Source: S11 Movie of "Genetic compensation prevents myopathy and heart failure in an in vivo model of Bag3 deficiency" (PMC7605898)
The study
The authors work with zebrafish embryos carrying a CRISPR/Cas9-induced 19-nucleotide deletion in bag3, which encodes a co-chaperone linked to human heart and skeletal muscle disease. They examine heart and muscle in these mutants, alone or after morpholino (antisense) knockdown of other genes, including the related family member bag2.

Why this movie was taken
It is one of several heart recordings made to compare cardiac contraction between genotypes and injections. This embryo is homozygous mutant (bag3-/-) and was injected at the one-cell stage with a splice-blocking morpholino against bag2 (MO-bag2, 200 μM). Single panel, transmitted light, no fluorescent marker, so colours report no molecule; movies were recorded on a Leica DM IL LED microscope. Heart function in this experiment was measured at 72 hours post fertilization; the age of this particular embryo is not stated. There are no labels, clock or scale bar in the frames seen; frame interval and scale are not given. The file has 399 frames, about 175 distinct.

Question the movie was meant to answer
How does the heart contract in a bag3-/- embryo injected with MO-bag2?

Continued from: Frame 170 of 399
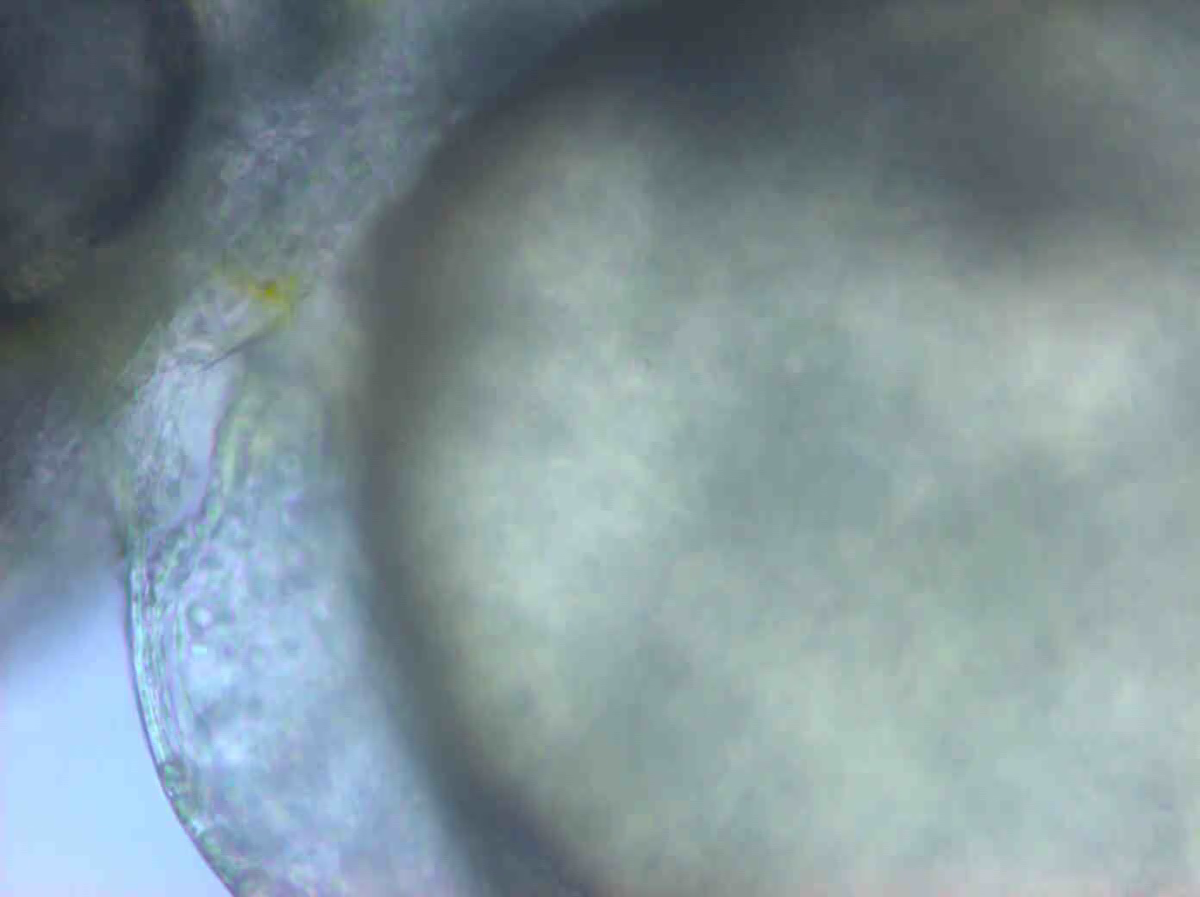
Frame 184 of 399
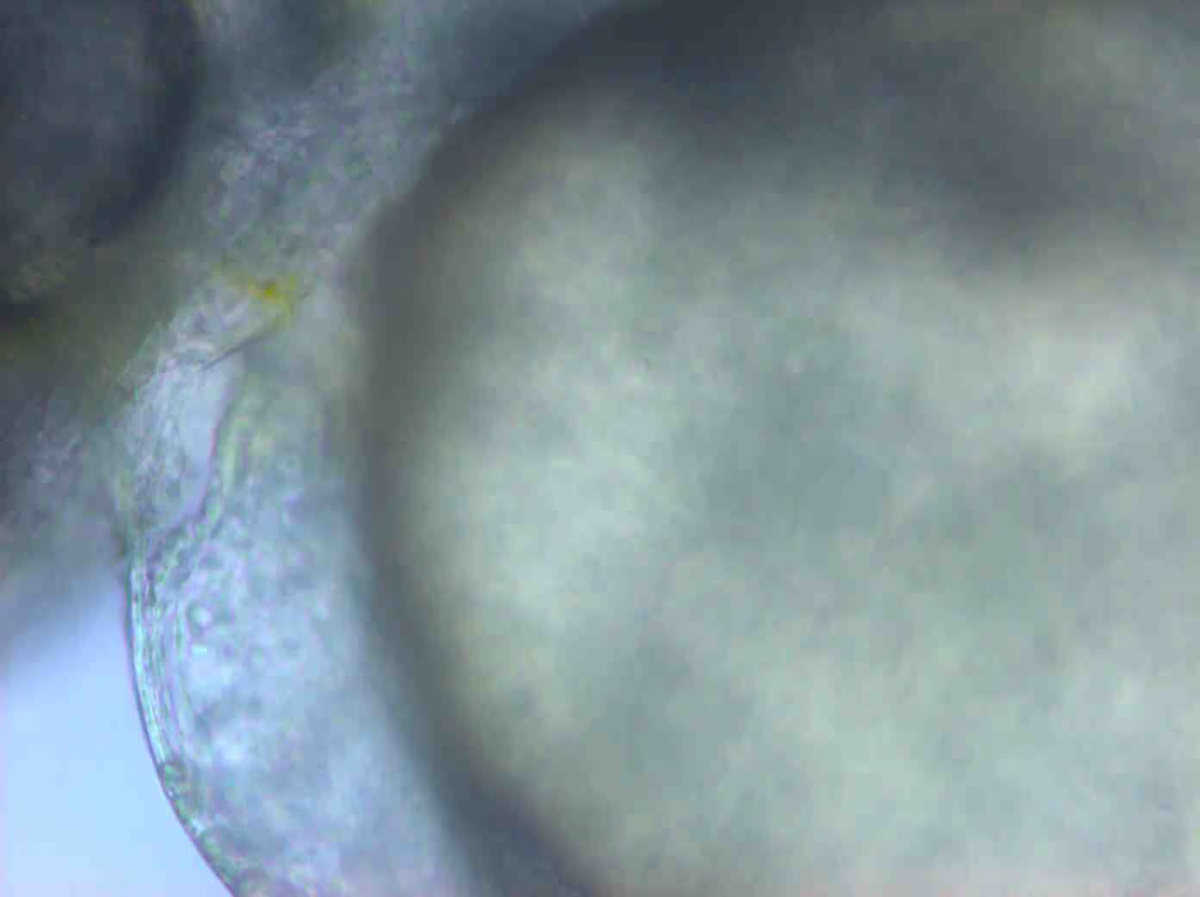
No new moment of the heartbeat is recorded: the smooth slope of the wall, the clear pocket on the head side, the ring and granular contours beside the ventral pericardial wall, and the yolk margin are the same picture as at frame 170. Granules that keep their places within one repeated picture say nothing about whether blood is flowing, so this is not evidence of stalled circulation or a pause in the beat.

The view does show the wall beside the clear pocket as two roughly parallel edges. They may be the outer and inner faces of the thin heart wall, where myocardium overlies endocardium with a little extracellular matrix between, although a fold seen edge-on would look similar.

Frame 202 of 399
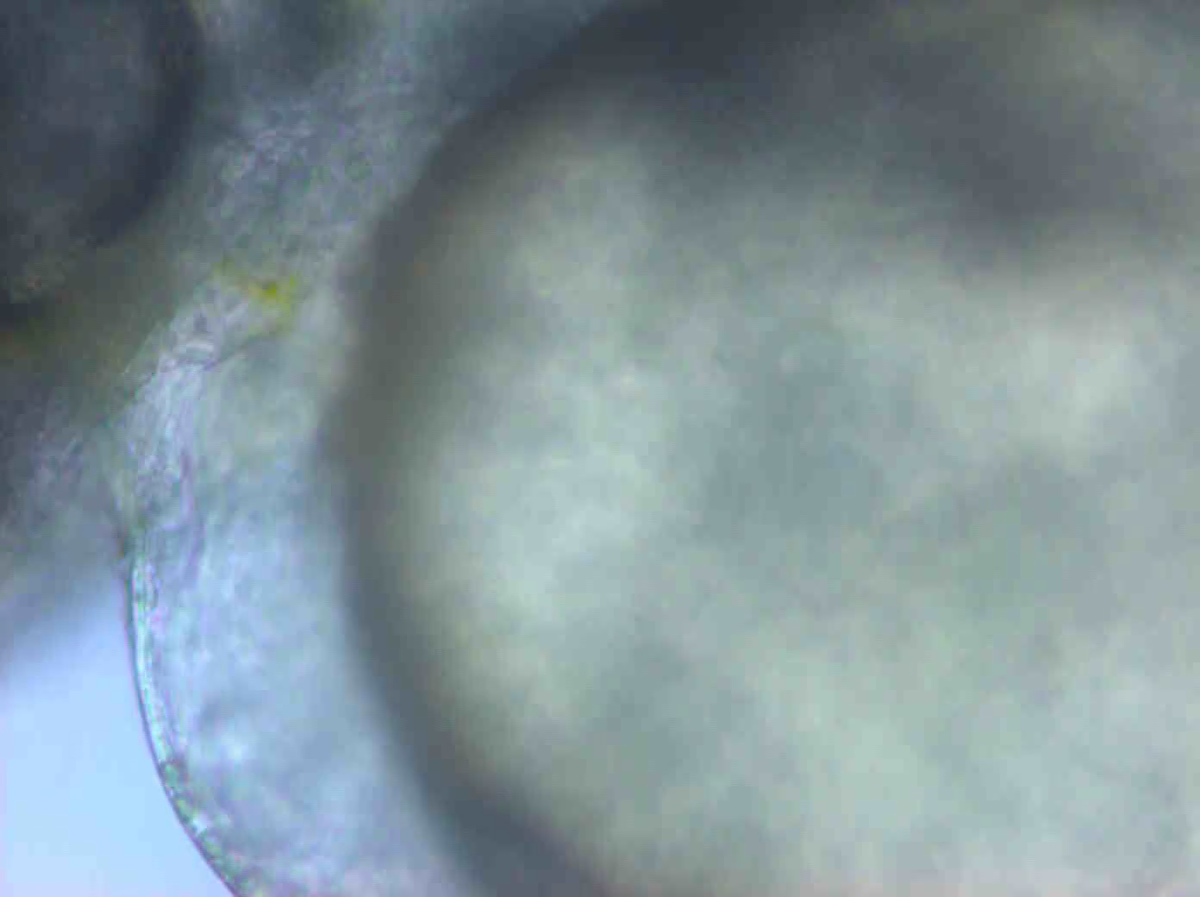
The heart enters its smooth state for a third time, caught here at two stages. From frame 185 the ring and granules have blurred, while the edge beside the clear pocket stays sharp and the yolk margin has barely moved. At frame 202 the pocket has closed, a faint, more upright edge remains near the ventral wall, and the yolk bows toward the heart.

The yolk shift therefore belongs with the later change near the head rather than with the loss of texture. If the pocket is pericardial fluid, its closure suggests the chamber beside it, probably the ventricle, is expanding, while the yolk moves into space left by an emptying atrium. Another heart in this study, a bag3 mutant given a bag3 morpholino, gives this reading some support: its blood is visible, and its yolk margin bows forward and the gap beside its ventricle closes just when the atrium has emptied and the ventricle is full. The smooth state is therefore probably the end of ventricular filling. Rotation of the heart out of focus remains an alternative, because neither atrial contraction nor valve flow is visible in this embryo.

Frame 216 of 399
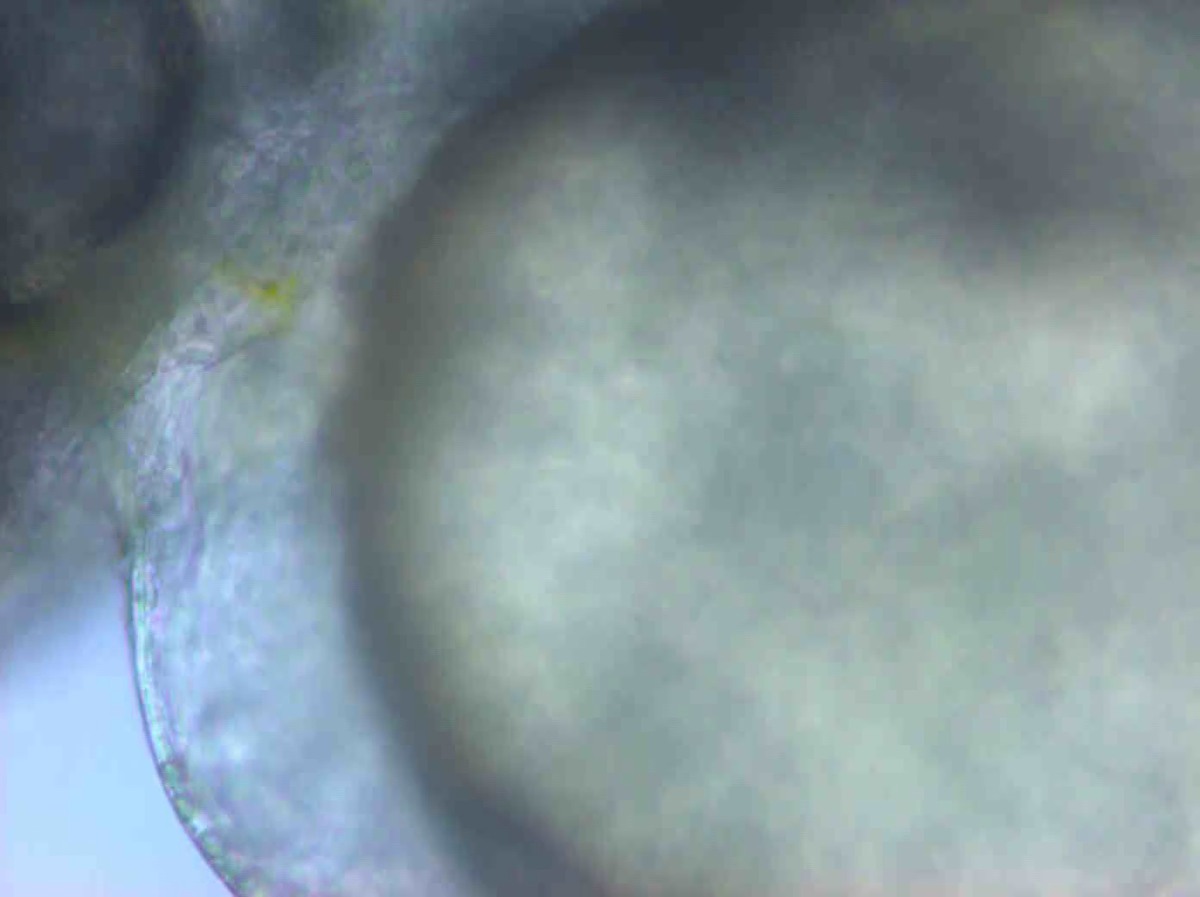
No new moment of the heartbeat is recorded: the upright wall edge near the ventral body wall, the streaked tissue beside it and the bowed yolk margin are the same picture as at frame 202. Nothing can be read from its stillness about a pause, refilling or blood flow.

The view does bear on my last interpretation. A pale, rounded region now lies between the streaked wall and the yolk, just below the pigment cell at the head end of the pericardial cavity, and it reaches into the place where the clear pocket had been. It is probably the expanded chamber beside that pocket, most likely the ventricle near its fullest. The atrium itself is not distinct, so its emptying is still inferred. Overlying tissue or a heart turned out of focus could give a similar pale region.

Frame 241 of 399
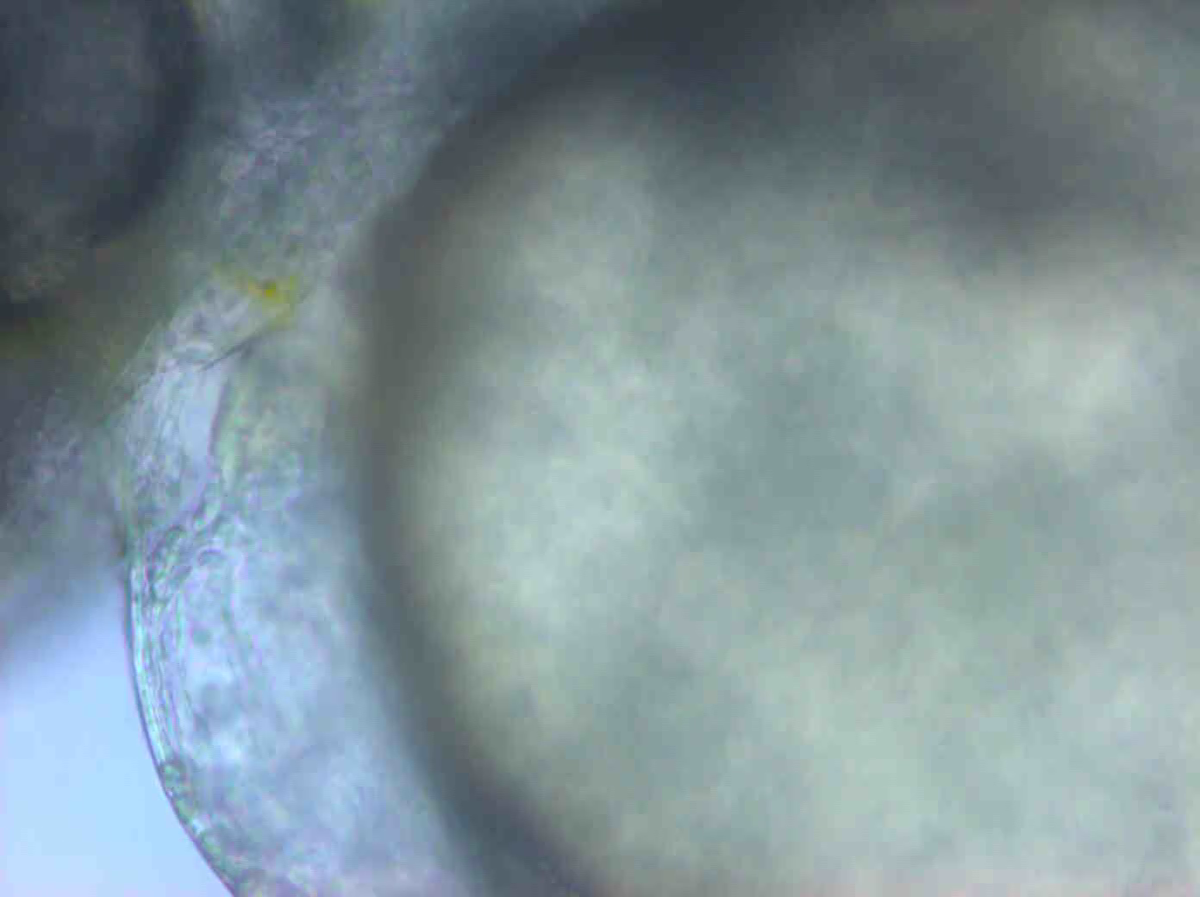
The heart returns to its crowded state for a fourth time, again caught in two steps, so its muscle is still driving a repeatable cycle. From frame 217 the clear pocket on the head side has reopened beside a wall edge that is becoming sharp and the yolk has withdrawn, while the granular contours remain indistinct. From frame 234 the layered contours beside the ventral body wall are back, with a single dark, rounded body behind them.

Pocket and yolk again change together. If the pocket is pericardial fluid, the neighbouring chamber has probably drawn inward by contracting, while atrial refilling or traction displaces the yolk.

Texture is lost before the yolk moves on the way into the smooth state, and returns after the yolk has withdrawn on the way out. One wall passing through the focal plane would do this, so the texture change need not mean that separate regions move in sequence. The pale region near the pigment cell now shows a sharp border and granular texture, which favours heart tissue over fluid.

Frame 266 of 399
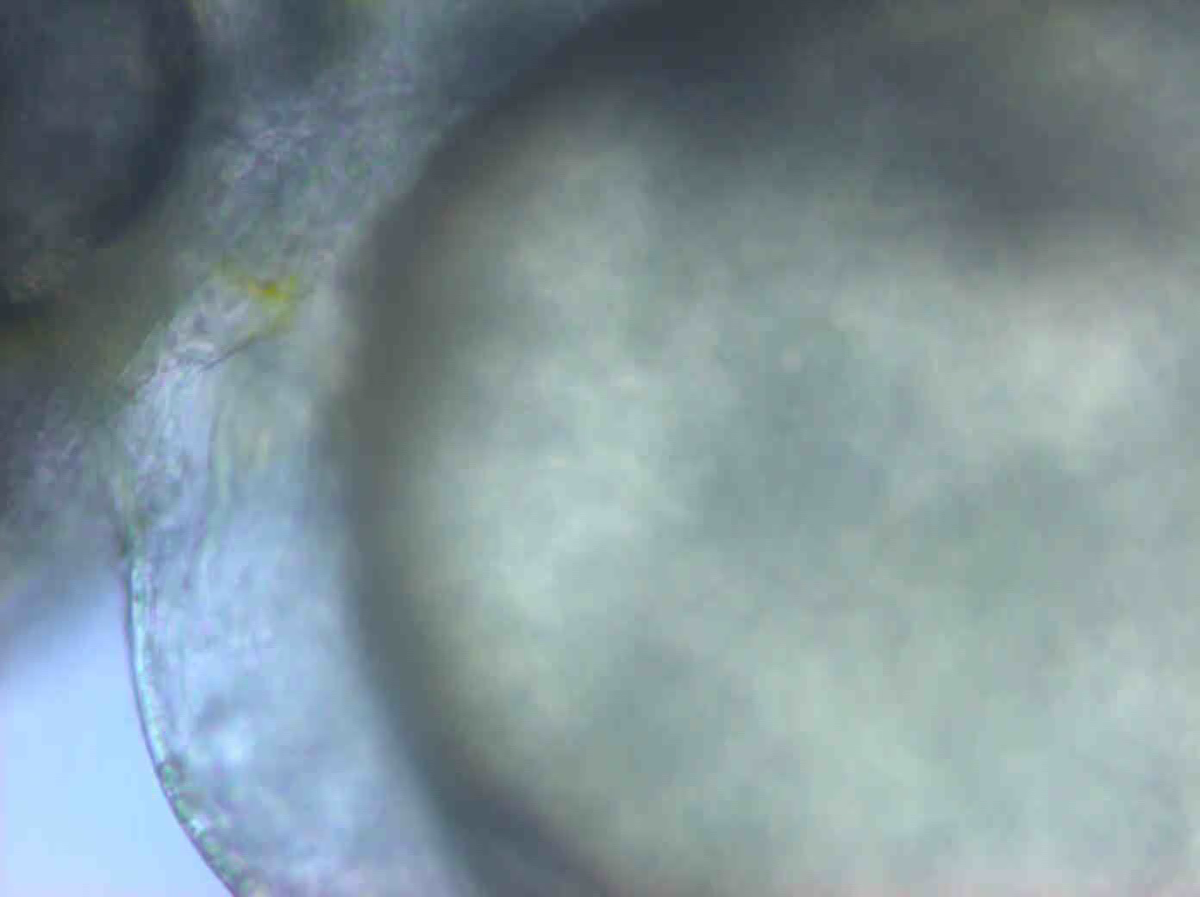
The heart leaves its crowded state for the fourth time, so its muscle is still cycling. By frame 253 the inward bend has opened into a smooth slope beside the clear pocket, with the small ring still sharp and the yolk hardly moved, as in the previous crowded phase. By frame 266 the ring and granules have faded, the wall stands more upright, and the yolk bows toward the heart.

This time the pocket stays partly open while the yolk is already bowed, so my statement that pocket and yolk change together was too strong. The wall beside the pocket moves little as the yolk advances, so the probable heart tissue between them looks narrower. That gives some support back to the idea that the yolk follows an emptying chamber, perhaps the atrium while the ventricle fills. The tissue could instead have been pulled or rotated out of focus, and no blood can be followed between chambers.

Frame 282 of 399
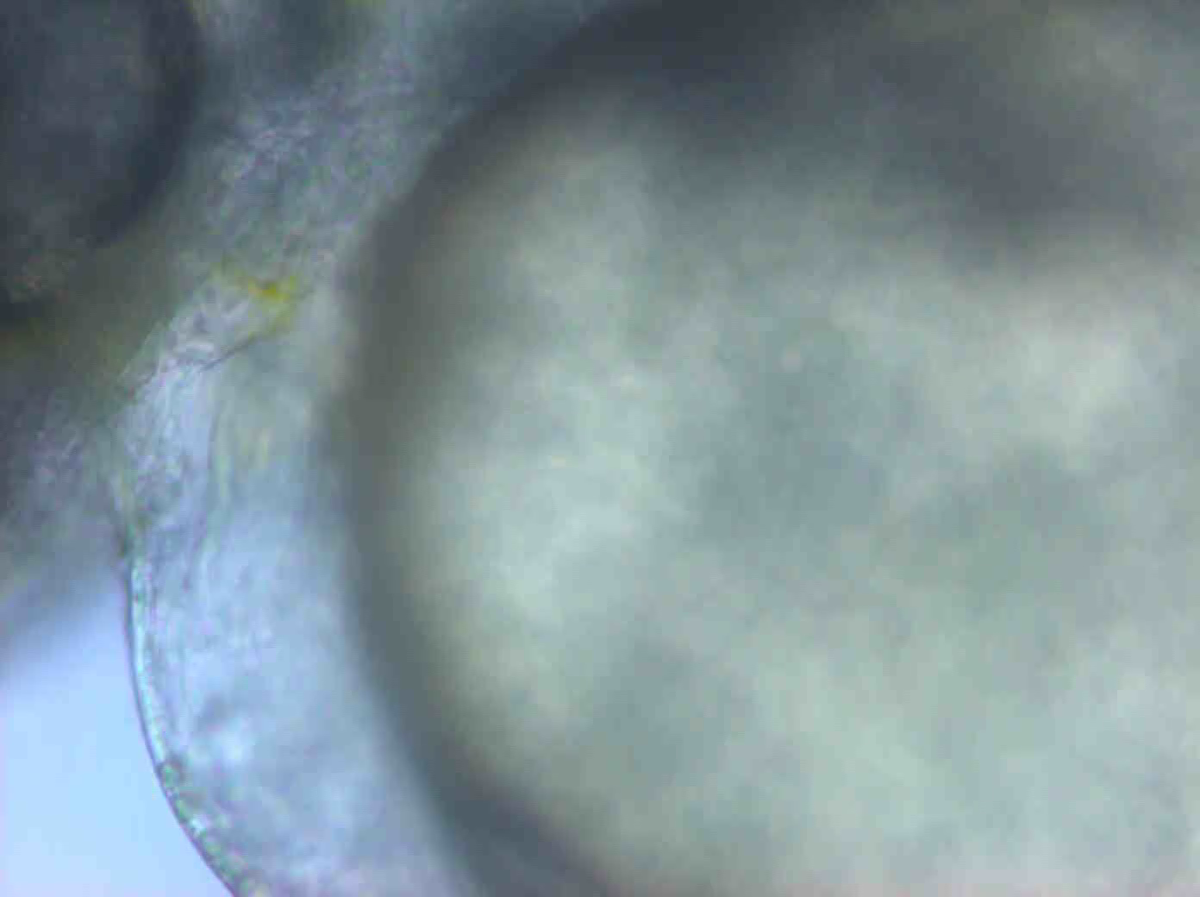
The heart shows no visible movement over this interval. The upright wall edge, the partly open pocket beside it and the bowed yolk margin all stay as they were at frame 266. No contraction, filling step or blood flow is recorded, and with so many repeated frames this may be a single moment held on screen, so it says nothing about a pause in the beat or a failing heart in this bag3 mutant with bag2 targeted.

The held view does show short pale streaks in the tissue between the upright edge and the yolk, lying roughly parallel to that edge. They could be folds of the heart wall seen edge-on, or blood cells smeared by movement during the exposure. Because they do not shift, they cannot show whether blood is passing between the chambers, and the idea that the atrium is emptying into the ventricle gains no further support here.

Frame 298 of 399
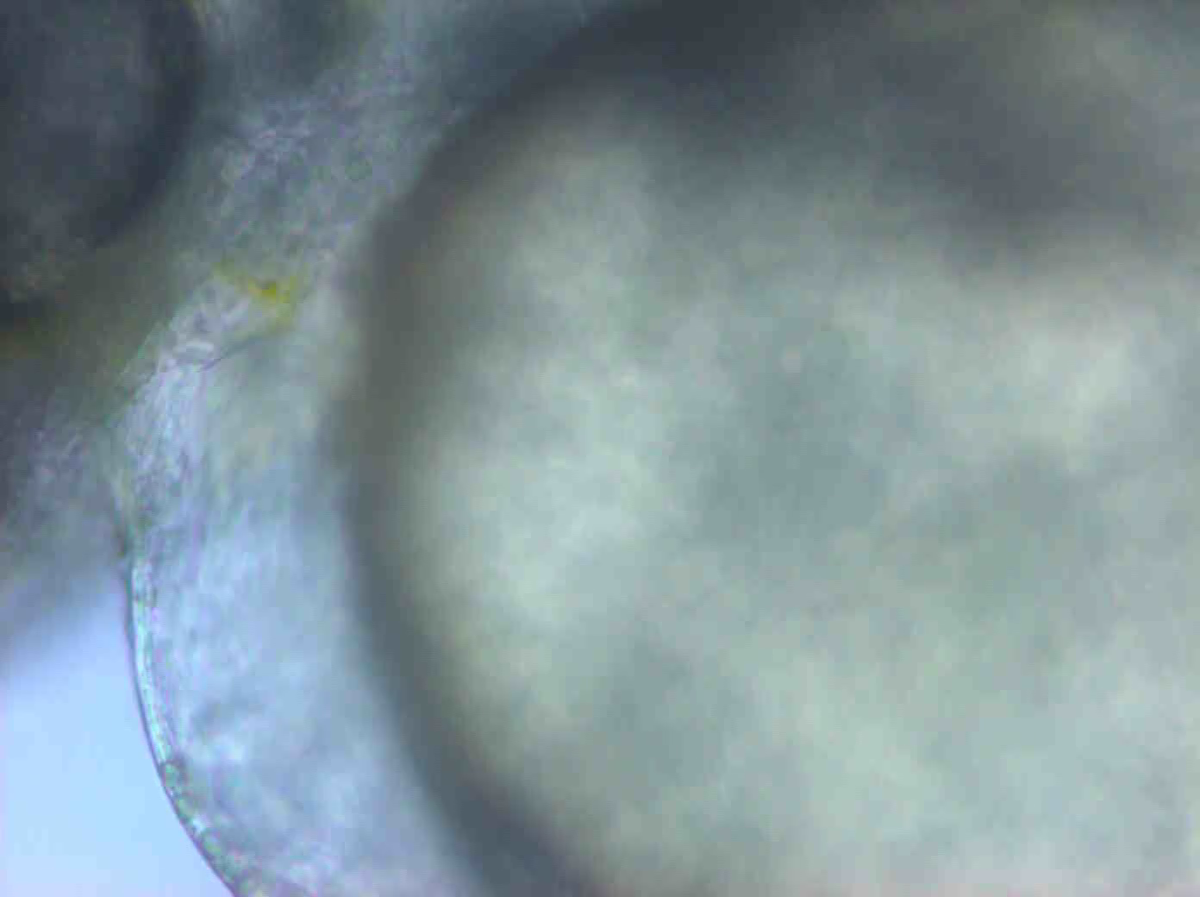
The heart takes one further step within its smooth state, so the fourth cycle continues past the partly open position it held at frame 282. From frame 283 the upright wall edge beside the pocket has lost its definition, fine streaks lie where the pocket was, and the pale streaks nearer the yolk have faded. The picture is then repeated through frame 298.

The yolk was already bowed toward the heart before the pocket disappeared, and its margin has now eased back by about a third of that displacement at mid-height and below. Yolk displacement therefore came first in this cycle, and loss of the pocket followed; the greatest bowing may have fallen between the two pictures. If the pocket is pericardial fluid, the neighbouring chamber, probably the ventricle, may have expanded late in filling, after an atrial contraction began to draw the yolk forward. The wall could equally have rotated out of focus, so ventricular filling remains a guess, and no blood can be followed.

